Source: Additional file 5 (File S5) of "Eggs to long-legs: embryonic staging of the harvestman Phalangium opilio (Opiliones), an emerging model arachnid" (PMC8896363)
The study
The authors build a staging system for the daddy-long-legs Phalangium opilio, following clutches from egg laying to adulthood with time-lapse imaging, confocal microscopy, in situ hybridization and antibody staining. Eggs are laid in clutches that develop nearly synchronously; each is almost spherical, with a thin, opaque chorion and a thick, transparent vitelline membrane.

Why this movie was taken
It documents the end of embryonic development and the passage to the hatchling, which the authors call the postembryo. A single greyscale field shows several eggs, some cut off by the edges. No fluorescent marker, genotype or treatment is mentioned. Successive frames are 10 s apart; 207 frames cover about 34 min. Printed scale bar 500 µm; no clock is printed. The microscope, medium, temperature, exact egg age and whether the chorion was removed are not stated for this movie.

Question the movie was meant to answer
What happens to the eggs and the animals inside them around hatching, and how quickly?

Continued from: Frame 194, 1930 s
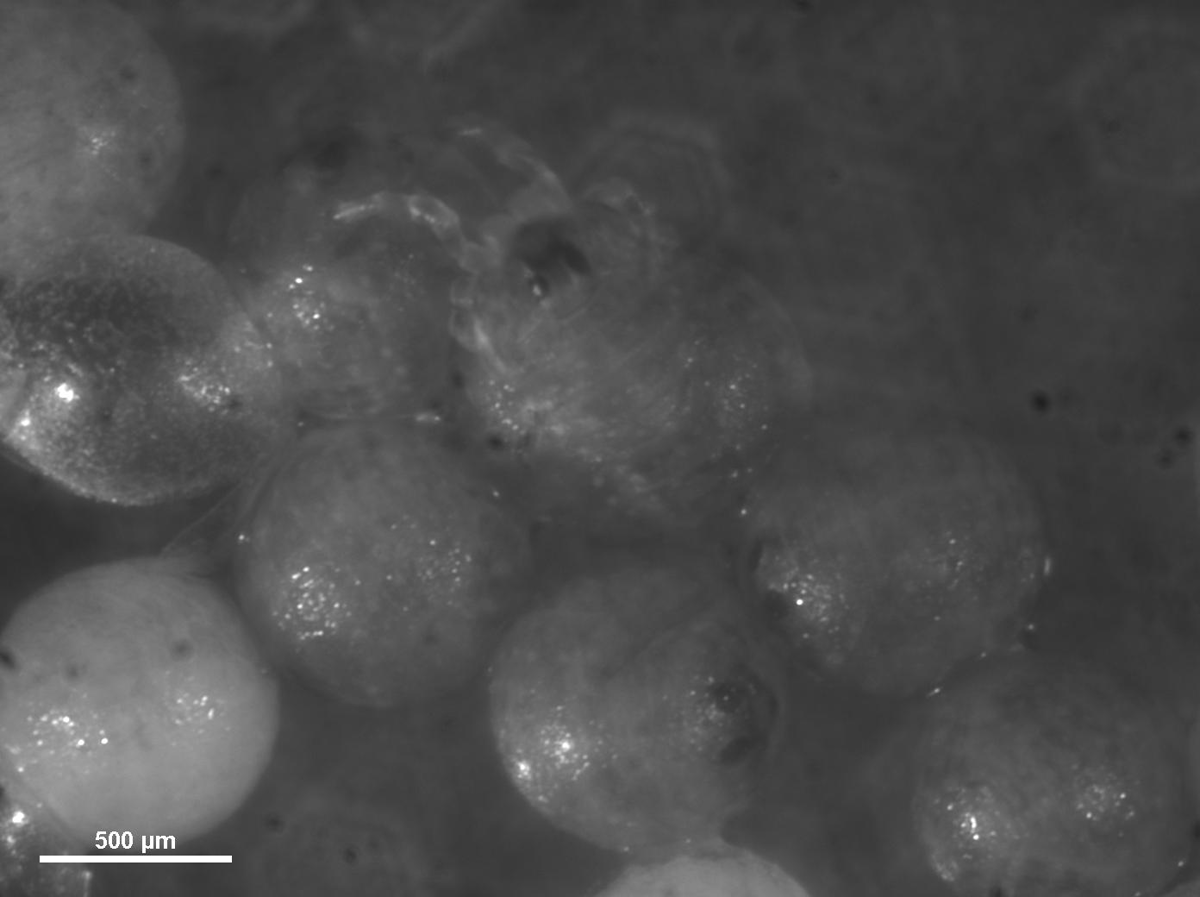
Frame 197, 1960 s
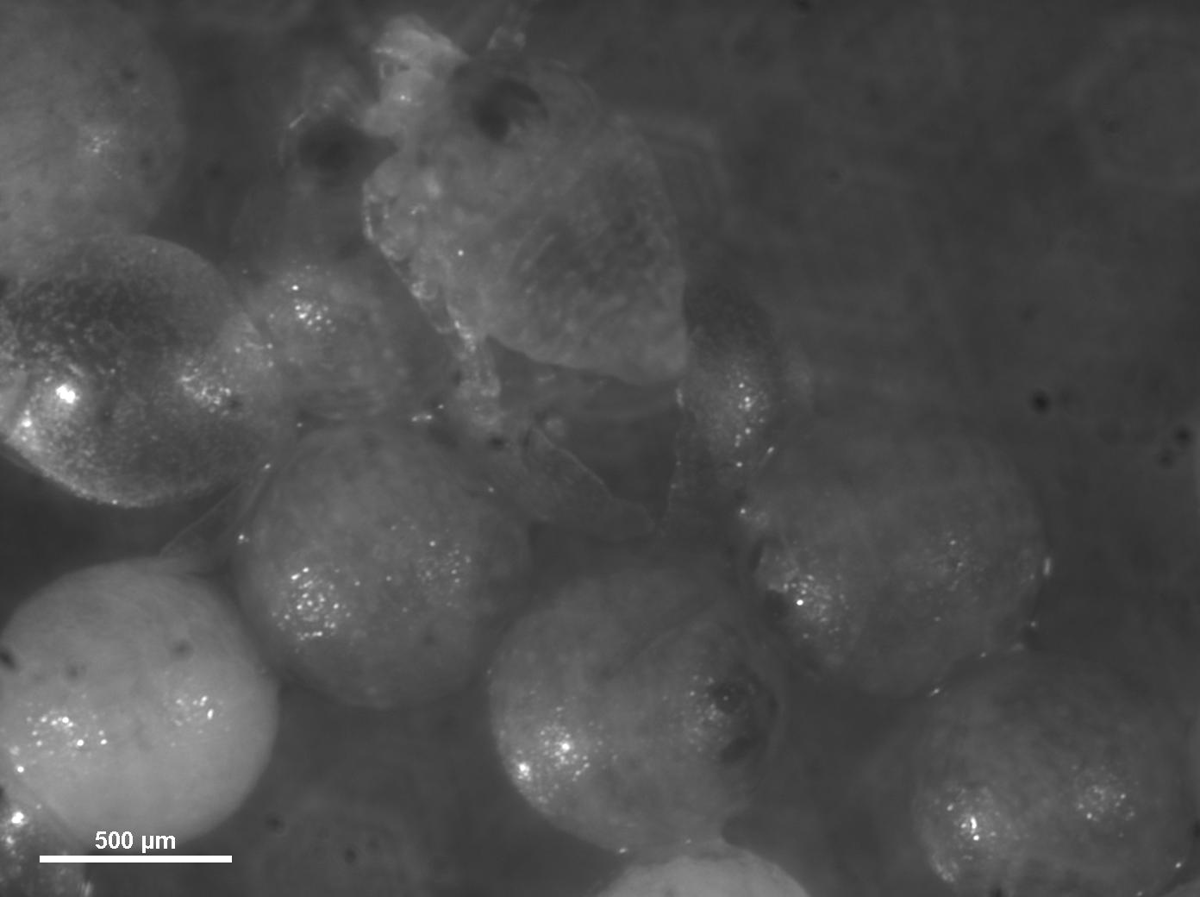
The upper middle animal pulls its body out of the egg, completing most of its hatching in one final surge. Until 1950 s its paired eyes, one on each side of a dark mound, barely advance while the front appendages spread and sweep around the head, blurred by speed at 1950 s. Meanwhile the trunk rises clear of slack membrane at its rear. By 1960 s the eyes have jumped nearly 0.4 mm and the whole tapered rear lies outside, leaving a thin, angular, collapsed envelope. This supports the earlier reading of the trailing creases as membrane slipping backward.

The appendages probably brace or pull while body-wall muscles squeeze haemolymph forward, and resistance drops once the widest part passes the opening. The freed trunk is now elongated, with darker mottling on its back, probably pigment or underlying gut and yolk. A jointed strand along its flank still reaches into the envelope, probably long legs not yet withdrawn, though attached membrane is possible. The neighbouring embryos remain enclosed.

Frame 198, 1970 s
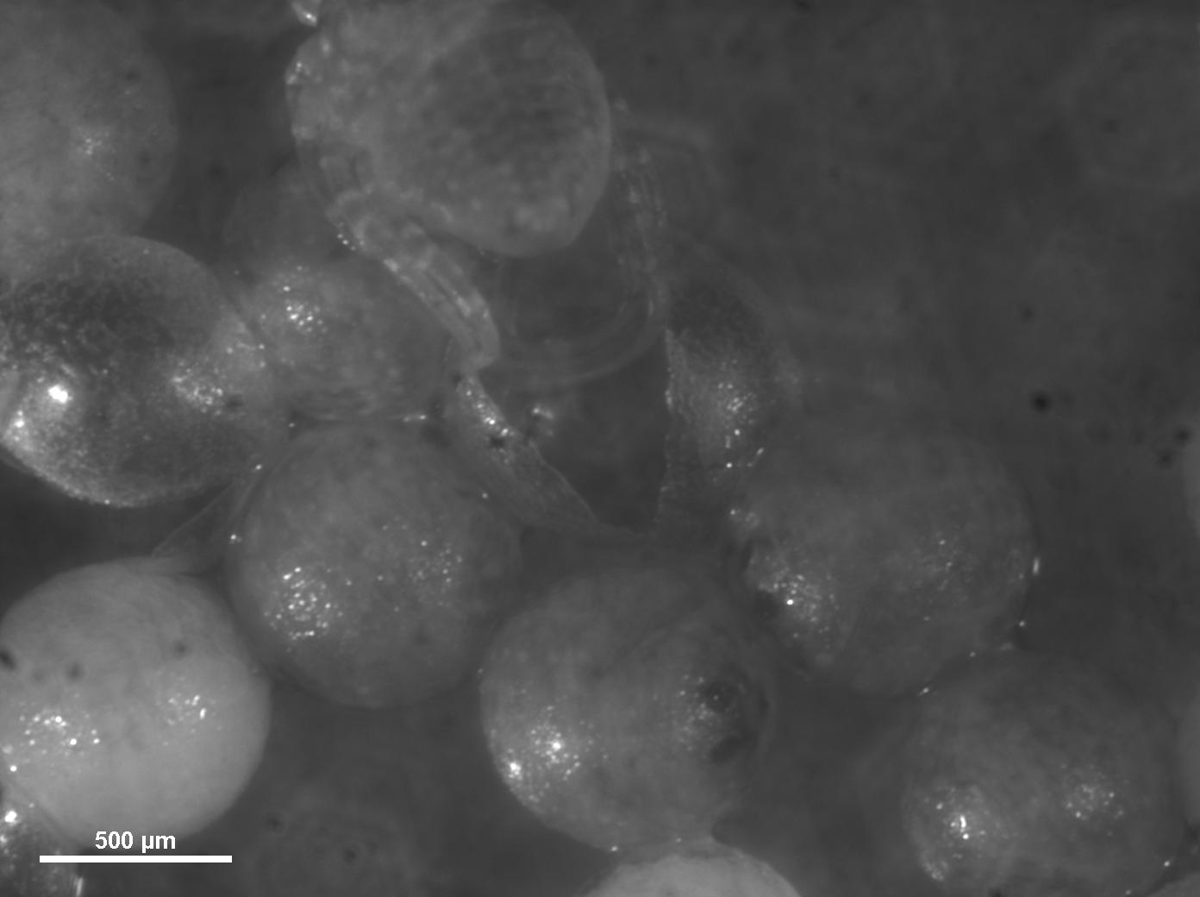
The hatchling keeps hauling itself out, and its long legs now trail behind as the last parts to leave. The trunk advances roughly 0.4 mm in 10 s, carrying the eyes out of view, and its rear changes from tapered to rounded. That rounding probably reflects soft body wall relaxing once the narrow opening no longer squeezes it. Faint transverse rows on the back probably mark opisthosomal segments.

Along one flank, the strand seen at 1960 s resolves into smooth, parallel tubes running back to the envelope, supporting legs over membrane. Fainter bands loop behind the trunk from the other flank and are probably the opposite legs, though shed cuticle is possible. Forward pulling by the body probably draws these legs out like limbs from sleeves, before haemolymph pressure straightens them.

The envelope now gapes in a V about 0.5 mm wide with crisp free edges, the clearest sign yet of the rupture. The neighbouring embryos remain enclosed.

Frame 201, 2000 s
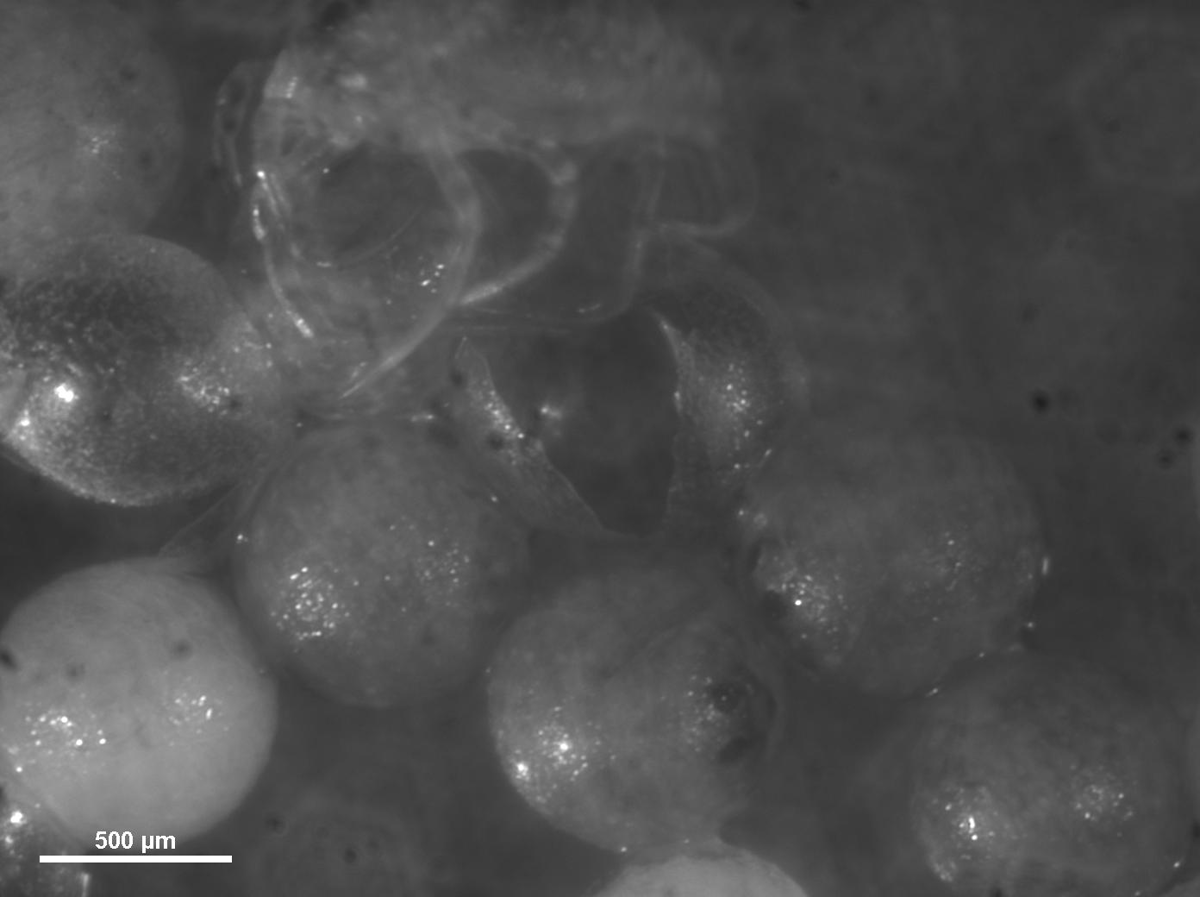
The hatchling frees its long legs from the envelope and begins spreading them, so this egg's hatching is essentially complete. At 1980 s the legs along one flank still run as parallel tubes converging on the torn envelope's edge. By 1990 s the trunk has swung about so that its long axis lies across its former path, and the legs have separated into arched, jointed limbs. By 2000 s at least two end in slender free tips, one with roughly 0.7 mm visible.

Body turning probably pulls the last segments out. Flexor muscles then probably bend the joints while haemolymph pressure helps extend them. Spiders extend their legs hydraulically (PMC7927609), but how far harvestmen share this is not shown here. The trunk blurs at 2000 s, perhaps because the legs are lifting it out of focus.

The bands from the opposite flank now show knee-like bends, favouring legs over shed cuticle; their ends may still lie across the opening. The empty envelope keeps its gape without its occupant, so it is stiff enough to hold the tear open. The neighbours remain enclosed.

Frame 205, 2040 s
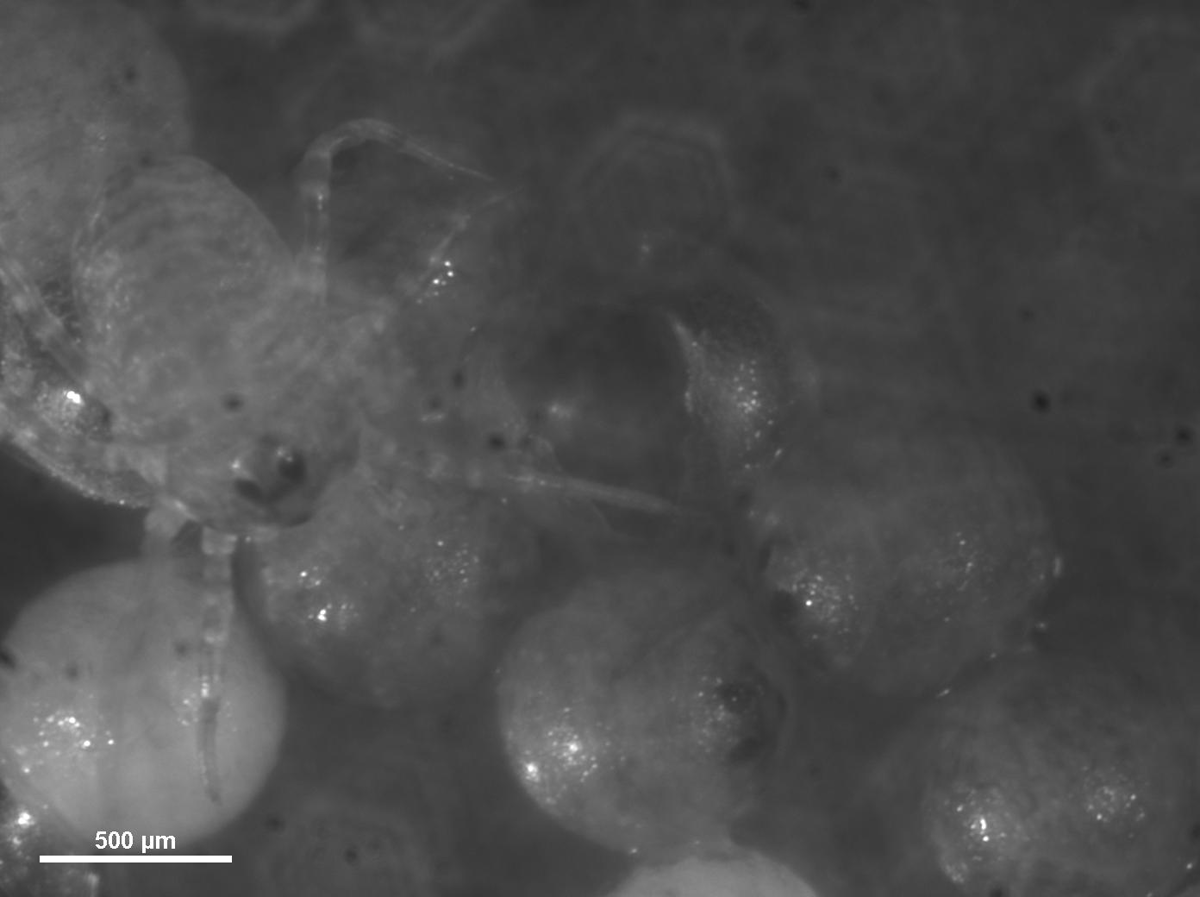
The hatchling finishes unfolding its legs and within about 40 s changes from struggling free to walking. It first pivots: the head comes round at 2010-2020 s while jointed front limbs swing beneath it, and by 2030 s both eyes face the clutch and one leg has straightened to about 0.8 mm. Haemolymph pressure probably supplies that extension, with flexor muscles making the knee bends still seen in other legs.

Between 2030 and 2040 s the eyes travel about 0.85 mm, carrying the head over the left central egg. One leg reaches across the palest egg and another lies across the empty envelope without shifting its left flap, whose free edge stays in place. This reach suggests the legs already support and steer the body, though the stepping sequence is too fast for 10 s sampling.

The trunk, now about 1 mm long and wider than the front limbs suggested, shows transverse opisthosomal rows. The neighbouring eggs shift slightly, probably jostled, but remain closed.

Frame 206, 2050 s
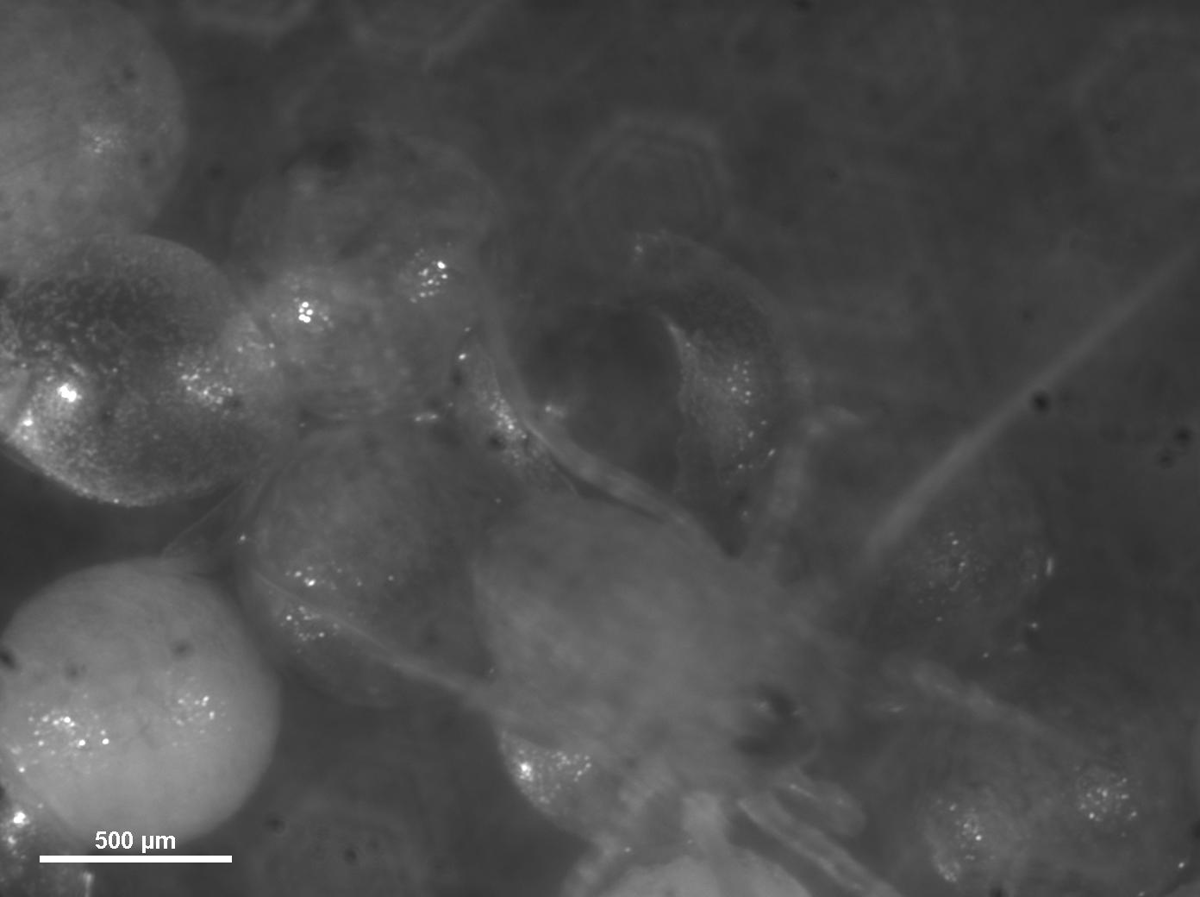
The hatchling walks back across the clutch, with its legs now carrying the body over the eggs. Its trunk shifts about 1.4 mm in 10 s, faster than the previous step, to lie over the lower central egg with the head toward the right-hand side of the clutch. The trunk blurs while the eggs beneath stay in focus, which fits legs raising it above them.

Its limbs spread as props and probes. Two trail back over the envelope and left central egg, shorter blunt appendages beside the head are probably pedipalps, and one leg reaches at least 1.1 mm as a thin, straight rod. Haemolymph pressure probably holds that leg extended, with muscles flexing the others. Its likeness to the rod seen before 500 s strengthens the idea that a free sibling's leg made that earlier reach.

The eggs it has just left remain round and closed. The dark patch near its head is probably its own eyes, although the underlying embryo's eyes lie almost there too.

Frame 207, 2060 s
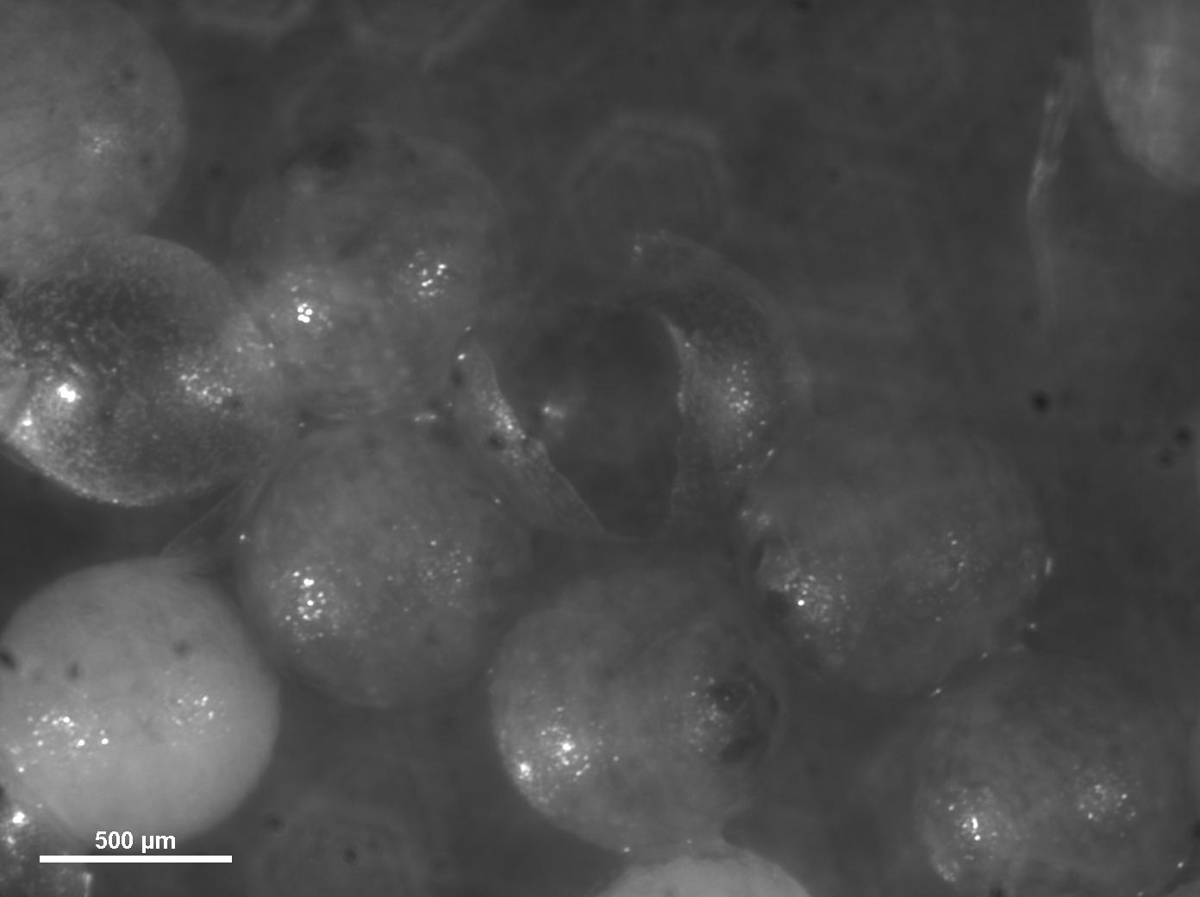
The hatchling walks off the clutch, so by the end of the movie it is a free postembryo that carries its own weight. In 10 s its trunk travels roughly 2 mm, and only a rounded, faintly banded part, probably the rear of the opisthosoma, still shows past the right-hand eggs. A slender, slightly bent process about 0.7 mm long beside it is probably a trailing leg. Flexor muscles and haemolymph pressure probably now drive walking as they drove leg unfolding.

The empty envelope keeps its gape, with both free edges meeting in a rounded base, so the covering opened broadly and stayed stiff. The lower central embryo is uncovered with its presumed eyes in place and its egg round, so being walked over did no visible harm. The dark patch at 2050 s lay slightly to one side of these eyes, supporting the hatchling's own.

From the first protruding lobes to walking away took about 7 minutes, and the last 2 included nearly all the trunk's exit. No sibling visibly hatched, so exit is fast but staggered.

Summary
Late harvestman embryos lie folded inside tough, transparent membranes. To leave, an animal must rupture its membrane, pass its body through the opening and unfold its long legs, probably by combining muscle contraction with haemolymph pressure. Only the upper middle embryo does so here. It is almost still for 10 min or more, then its surface pattern creeps, and from 1020 s it moves in short bursts with long rests. Eyes turn into view by 1320 s and out again in a fast turn at 1400-1410 s; more squirming follows, and a bundle of probable appendages comes to the surface between 1620 and 1710 s. From 1760 s the animal works without visible pause: front appendages unfold and stroke, and the trunk slips out by 1960 s, once its widest part has probably passed the opening. The long legs draw out last, by about 2000 s, then straighten. The hatchling walks by 2040 s and has nearly left view at 2060 s, leaving a gaping envelope. Its visible siblings stay enclosed and still. The six-sided pale patches that swell and fade over several eggs also lie over bare background, so they are out-of-focus highlights, not animals or membranes emerging.

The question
The movie answers this partly: clearly for one animal's exit, poorly for what starts it and for the clutch as a whole. That embryo moves in bursts for about 10 min (1020-1620 s) before its appendages show, then takes about 7 min from the first visible bundle (1620 s) to walking away (2060 s). The trunk's main exit takes only 10-20 s (1950-1970 s), and walking follows within about 80 s. The frames at 1330, 1620, 1760, 1960, 2000 and 2060 s show the sequence best. None shows the first tear, the egg tooth or which membrane broke. No sibling visibly hatches, so exit is fast but not synchronous to the minute; the clutch's full spread is unknown. A long rod that probes the eggs before 470 s is probably the leg of an animal already free, possibly a sibling hatched earlier, but its body is never seen.

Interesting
The embryo works in bursts of about 20-40 s, and its rests shorten: 60-90 s before 1400 s, 20-50 s until 1690 s, about 10 s by 1750 s, then none until the trunk is out. This could reflect a motor programme that speeds up, falling resistance as the membrane gives way, or pressure rebuilding between efforts. The pattern is clear, but comes from one animal. Faster imaging of many embryos, with haemolymph pressure recordings, would separate these ideas.

Mite-like animals patrol the eggs (920-940 s, 1130-1370 s, 1510-1520 s, 1610-1700 s). They could be scavengers, egg predators or culture contaminants. I am fairly sure they are not hatchlings, because they are only about 0.15-0.3 mm long, but unsure of their identity. The embryo's bursts began at 1020 s, between two visits, so the mite is not obviously the trigger. Collecting them and comparing hatching success with and without them would test their effect.

The freed trunk is about 1 mm long, from an egg of about 0.75 mm, so the body probably changes shape or expands on release. I am moderately sure of the elongation, but not of a volume gain, since a squeezed body can lengthen without growing. Measuring volume in three dimensions before and after exit, and tracing fluid uptake with dye, would distinguish them.

